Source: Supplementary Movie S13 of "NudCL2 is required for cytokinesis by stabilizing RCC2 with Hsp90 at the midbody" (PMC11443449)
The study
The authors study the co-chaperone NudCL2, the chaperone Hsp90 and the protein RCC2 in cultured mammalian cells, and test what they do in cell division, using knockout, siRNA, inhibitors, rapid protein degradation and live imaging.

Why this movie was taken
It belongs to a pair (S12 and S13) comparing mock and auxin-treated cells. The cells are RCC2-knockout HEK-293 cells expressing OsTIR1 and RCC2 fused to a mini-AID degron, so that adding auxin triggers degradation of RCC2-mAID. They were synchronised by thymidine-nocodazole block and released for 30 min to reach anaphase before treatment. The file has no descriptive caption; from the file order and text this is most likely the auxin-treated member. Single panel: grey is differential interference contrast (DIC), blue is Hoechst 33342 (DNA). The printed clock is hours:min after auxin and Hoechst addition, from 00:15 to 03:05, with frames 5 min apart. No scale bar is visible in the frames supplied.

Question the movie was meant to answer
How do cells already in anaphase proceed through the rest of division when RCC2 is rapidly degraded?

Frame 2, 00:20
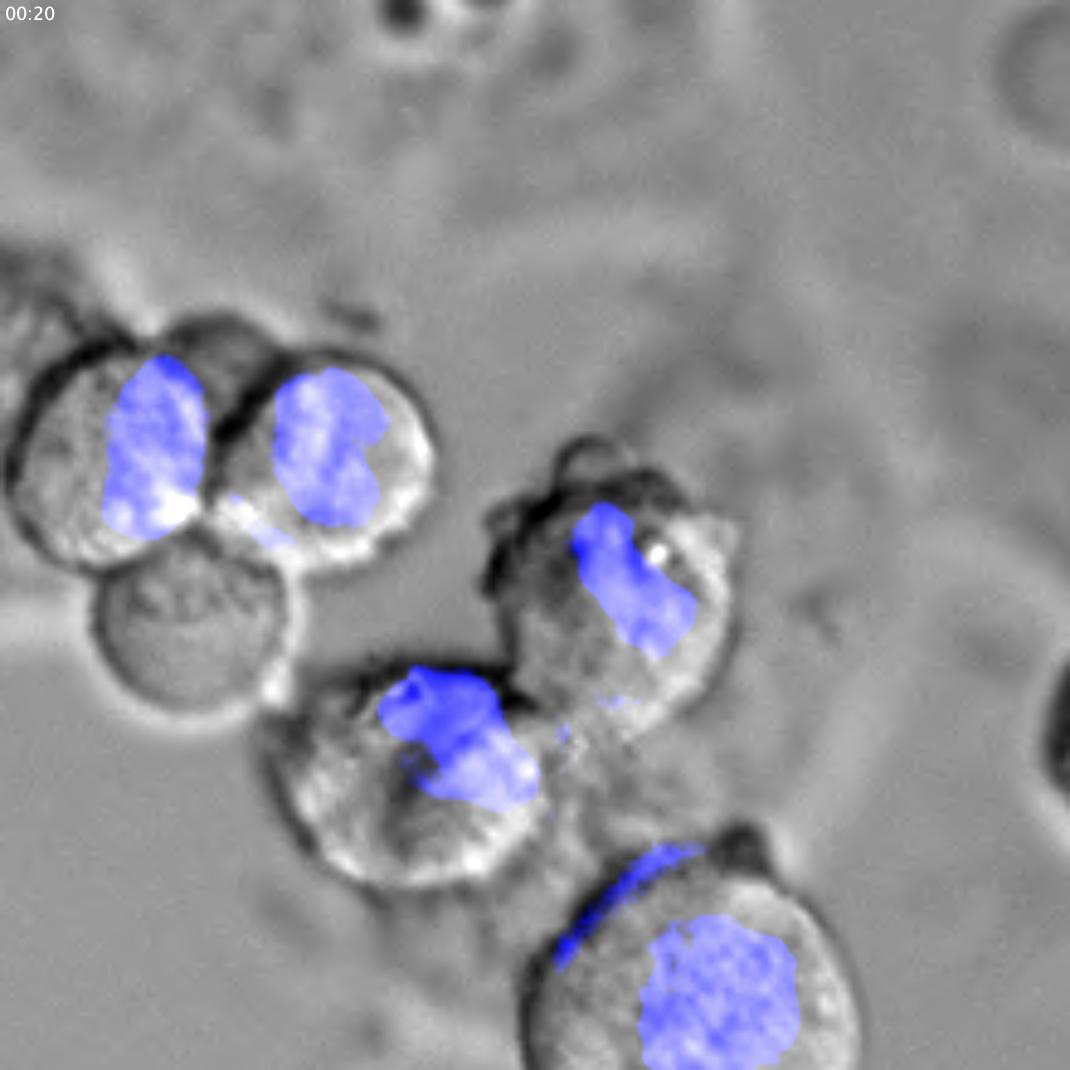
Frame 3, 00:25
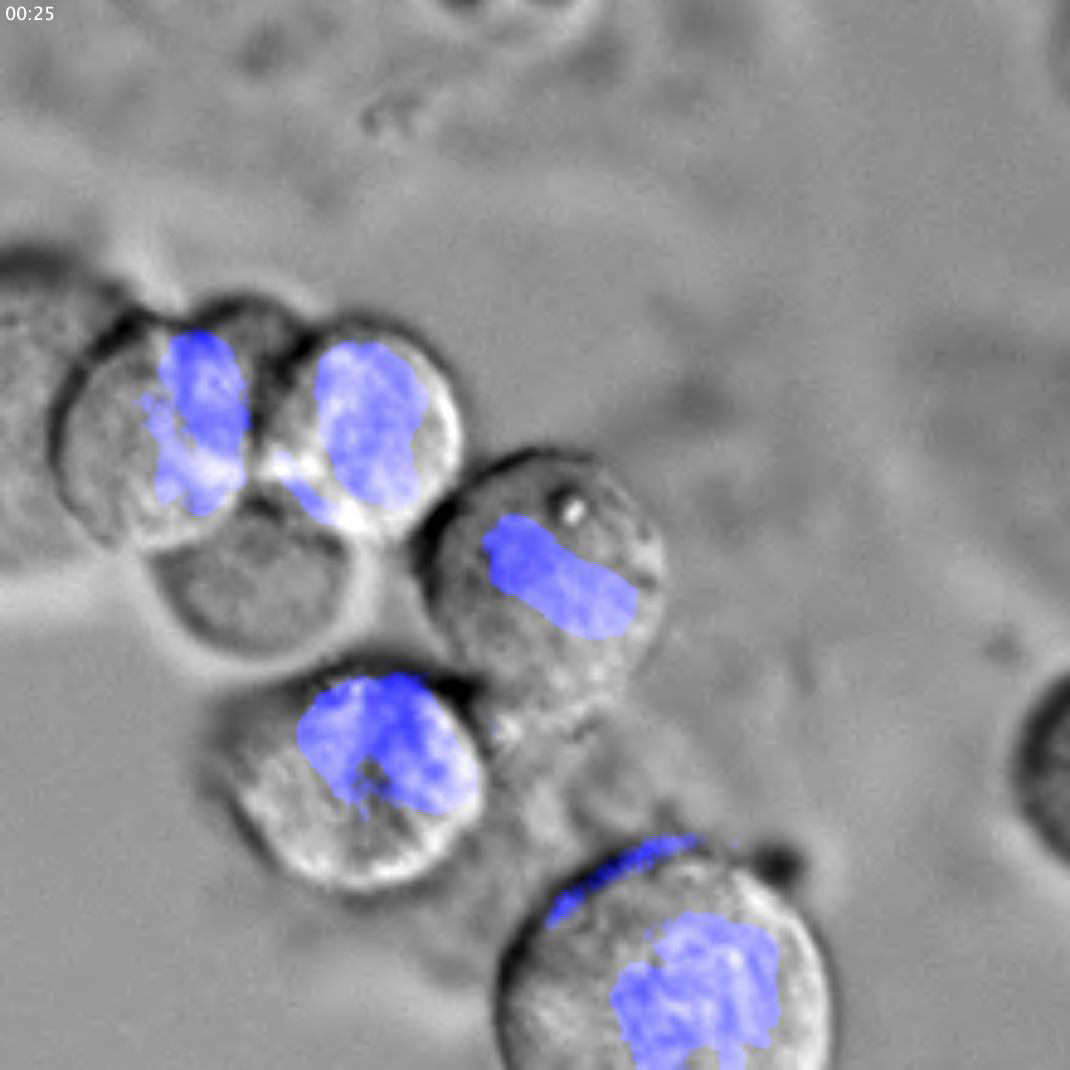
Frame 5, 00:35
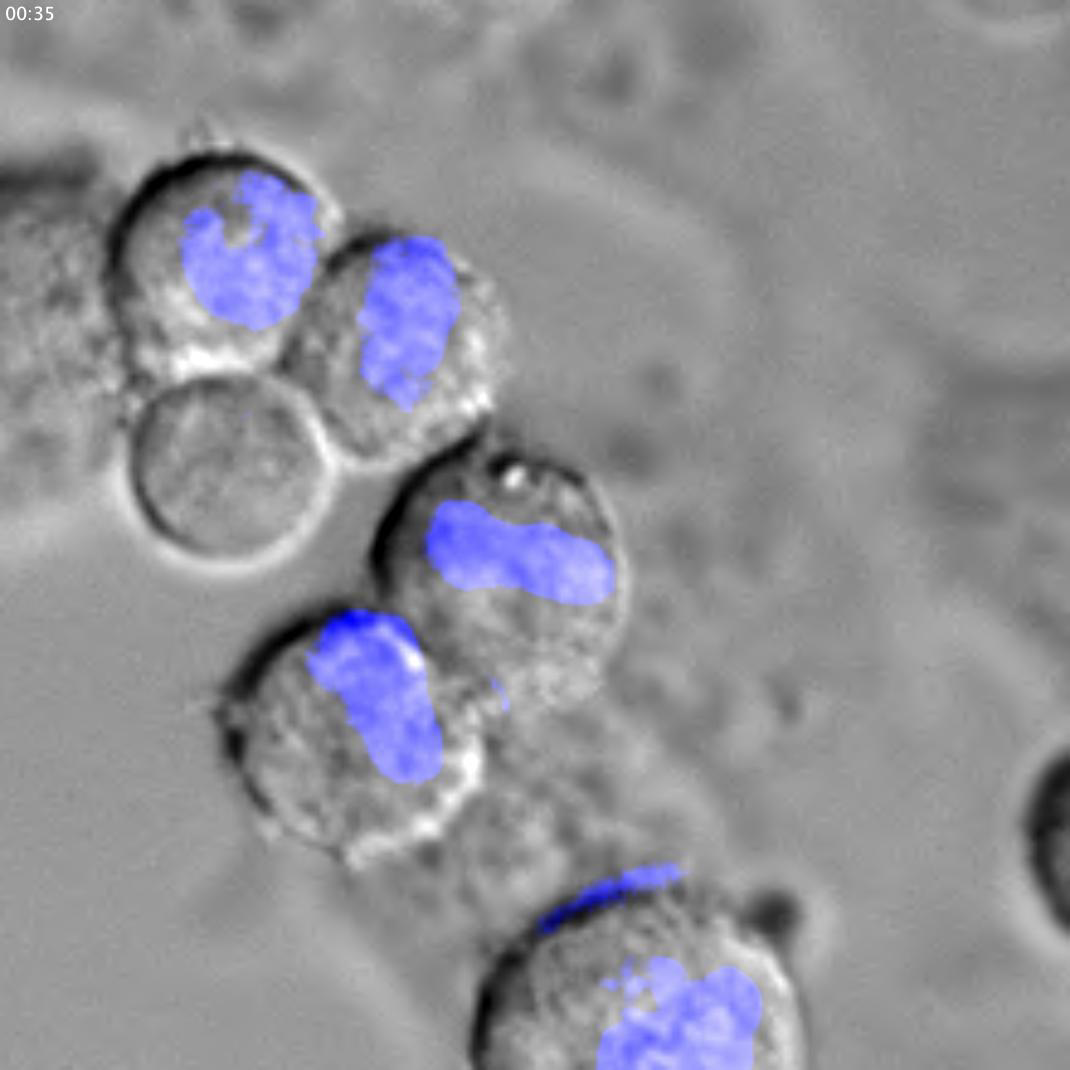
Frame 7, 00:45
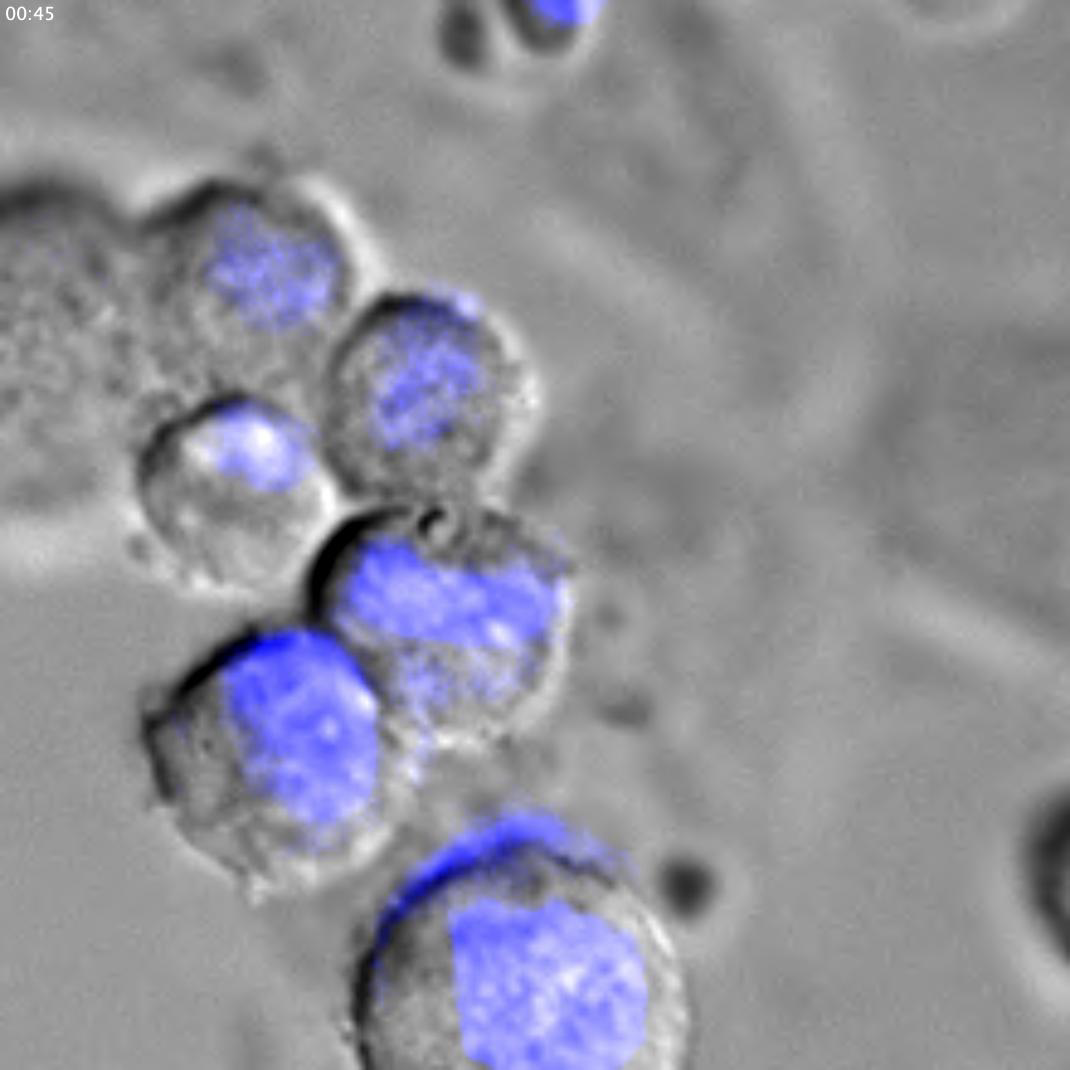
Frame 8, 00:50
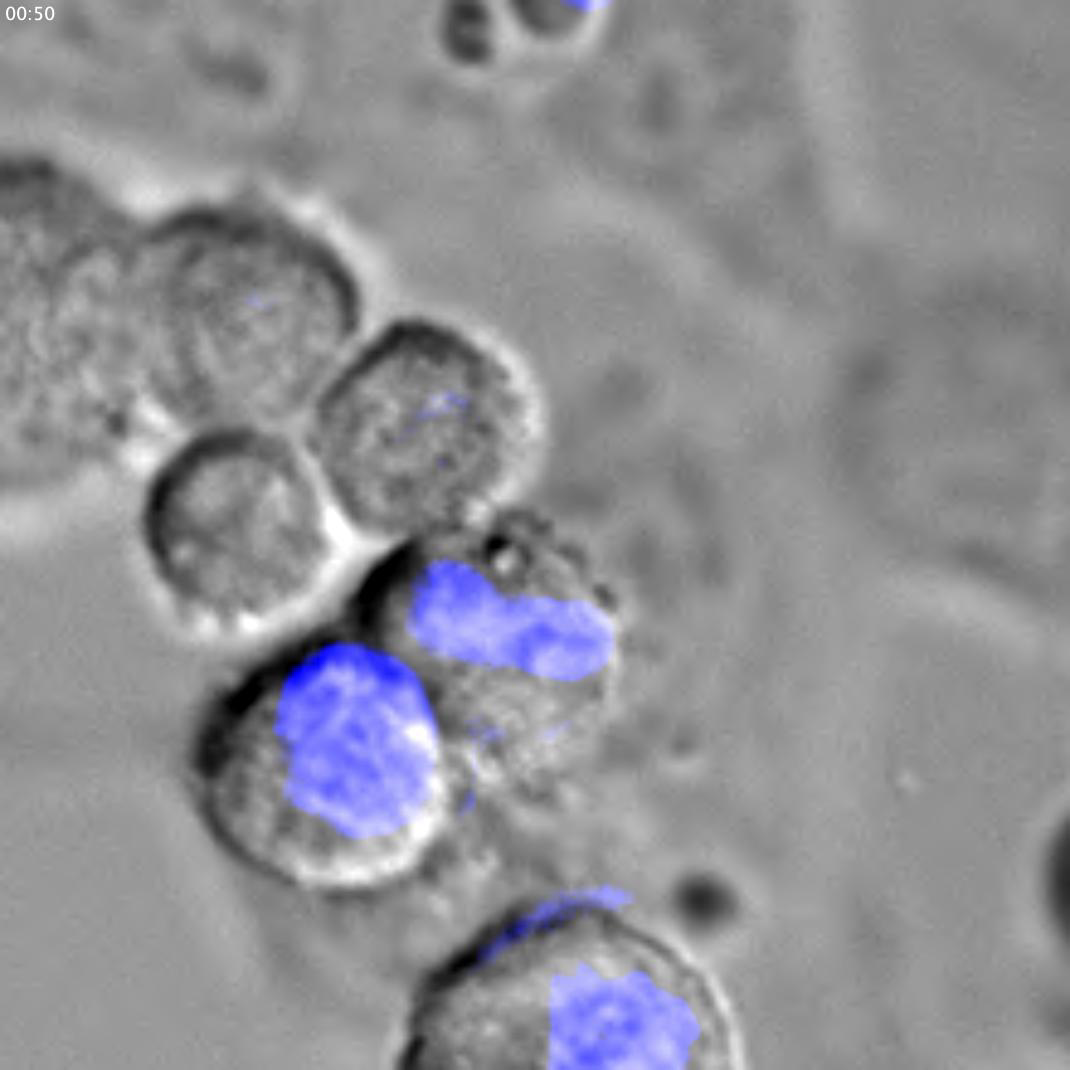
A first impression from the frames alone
Cleavage holds for about 40 min, then the daughters are lost into one outline. Frames: a deep furrow is present at 00:20, and a sharp boundary with a flank notch persists to about 00:55. The boundary weakens at 01:00, is largely gone by 01:05, and from 01:15 one rounded outline encloses both chromatin masses. Known: furrow regression after full ingression usually points to failed ring or midbody anchorage, or to a bridge never sealed by abscission, rather than failed RhoA activation. Inference: RCC2 may maintain the furrow or bridge rather than start it, or RCC2 may only fall low enough after ingression. The delay is the informative feature, but this is one cell and RCC2 loss is not imaged.

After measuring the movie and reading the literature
Divided daughters fuse back after RCC2 loss
In one filmed cell treated to degrade the protein RCC2, the cell pinched into two, stayed that way for roughly half an hour or more, and then became one cell outline with two nuclei, which is the result the paper itself reports.

What could not be tested comes first. There is one RCC2-degron cell, no membrane marker, no live midbody marker and no image of RCC2 in it. Cytoplasmic fusion, cause and mechanism are therefore untested in this movie, and the moment of boundary loss falls on acquisition steps.

A dividing cell must hold its pinched membrane at the midbody until the bridge is cut. Here, in 1 of 1 cell, that hold appears to fail. The cell is notched at 00:15, has two rounded daughters with a narrow waist from 00:20, and a sharp boundary to about 00:50. By 01:15 one outline holds both chromatin masses, and from 02:15-02:20 two nuclei sit side by side.

The timing is weaker than first written. Brightness, field and focal plane jump at frame 9, with more steps at frames 11-12 and 20. Junction contrast falls from 95 to 34 exactly there, and reaches the level inside the daughters at frame 11, but rises again to 48-82 in frames 12-15. A neighbouring touching pair keeps 69-99 in frames 9-11, though only about 55 in frames 12-13. The honest window is 00:50-01:15, a hold of 30-55 min.

The end state is firmer. In 9 of 9 late frames the gap between the nuclei shows no more contrast than the nuclei themselves; the cell's outer edge, the control, clearly works in 5 of the 9.

The sequence is seen in 4 of 4 other depletion movies, two of them RCC2 siRNA, and not in the 1 mock movie, whose nuclei end about 530 px apart against 130 here. All were chosen by the authors.

The best reading is late furrow regression. Ingression succeeding is seen; a bridge or midbody fault is inferred, with support from the paper's fixed siRCC2 staining. The reader's alternative, that RCC2 falls only after ingression, is weakened: the blot drops by 15 min, and cells depleted beforehand also ingress and hold. Residual RCC2 could still matter, and about one in eight mock cells fails anyway.

This is the paper's own result. It describes ingression then regression, cites this movie, prints this cell in Fig. 6L, counts failures in 6M and draws the model in 6R; Fig. 1 shows the NudCL2 parallel, and no supplement legend covers the RCC2 degron. Late regression with lost midbody anchoring, half an hour to 2.5 h after furrowing, is known in human hepatocytes. Only the hold time is unmeasured in what I read, and one cell cannot supply it.

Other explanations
1. Plane change hides an intact boundary: about 10% as full explanation, but likely contributes to the sharp drop at 00:55. For: steps at frames 9, 11, 12. Against: neighbour boundary stays visible; no late partition.
2. The delay is the time RCC2 takes to fall: about 25% as a contributor. Fig. 6K shows a clear drop at 15 min, the first frame, then decline to faint at 75 min (by eye, population blot). Siblings S10 and S11, with RCC2 lowered by siRNA beforehand, also ingress and hold, so slow decay is not needed; siRNA leaves residual RCC2 (Fig. 6A), so it is not excluded.
3. Background failure unrelated to auxin: about 15-20% for this cell (12% mock versus 55% auxin).
4. Trapped chromatin: about 5%. No lasting thread seen in S13; the mock cell with a thin Hoechst thread stayed two.

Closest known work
PMC11443449 (source, opened): same cell, same conclusion. Left as new: nothing but a measured hold time, n = 1.
PMC11090133 (opened at passages): human hepatocyte endomitosis; furrows ingress and regress half an hour to 2.5 h after furrowing onset with membrane detached from the midbody. Same kind of event and delay; different cells, no RCC2.
PMC4510650 (opened at passages): TD-60/RCC2 knockdown, passenger complex and RalA in prometaphase; no furrow regression in the passages read.
PMC12886786 and PMC5192180 (search openings only, not opened): septin/centralspindlin anchoring; Aurora B abscission checkpoint with binucleate outcome.

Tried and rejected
Timing fusion from the junction profile: rejected after frame 11 (the value rises again, and frames 9 and 12 are acquisition steps). First late-gap test returned no value because the Hoechst mask never split into two; rerun with a two-cluster split and matched nulls. In that rerun the edge control failed or was weak in 4 of 9 frames. Delay purely from slow degradation: weakened, not excluded. Failed ring assembly: rejected for this cell, since it ingressed.

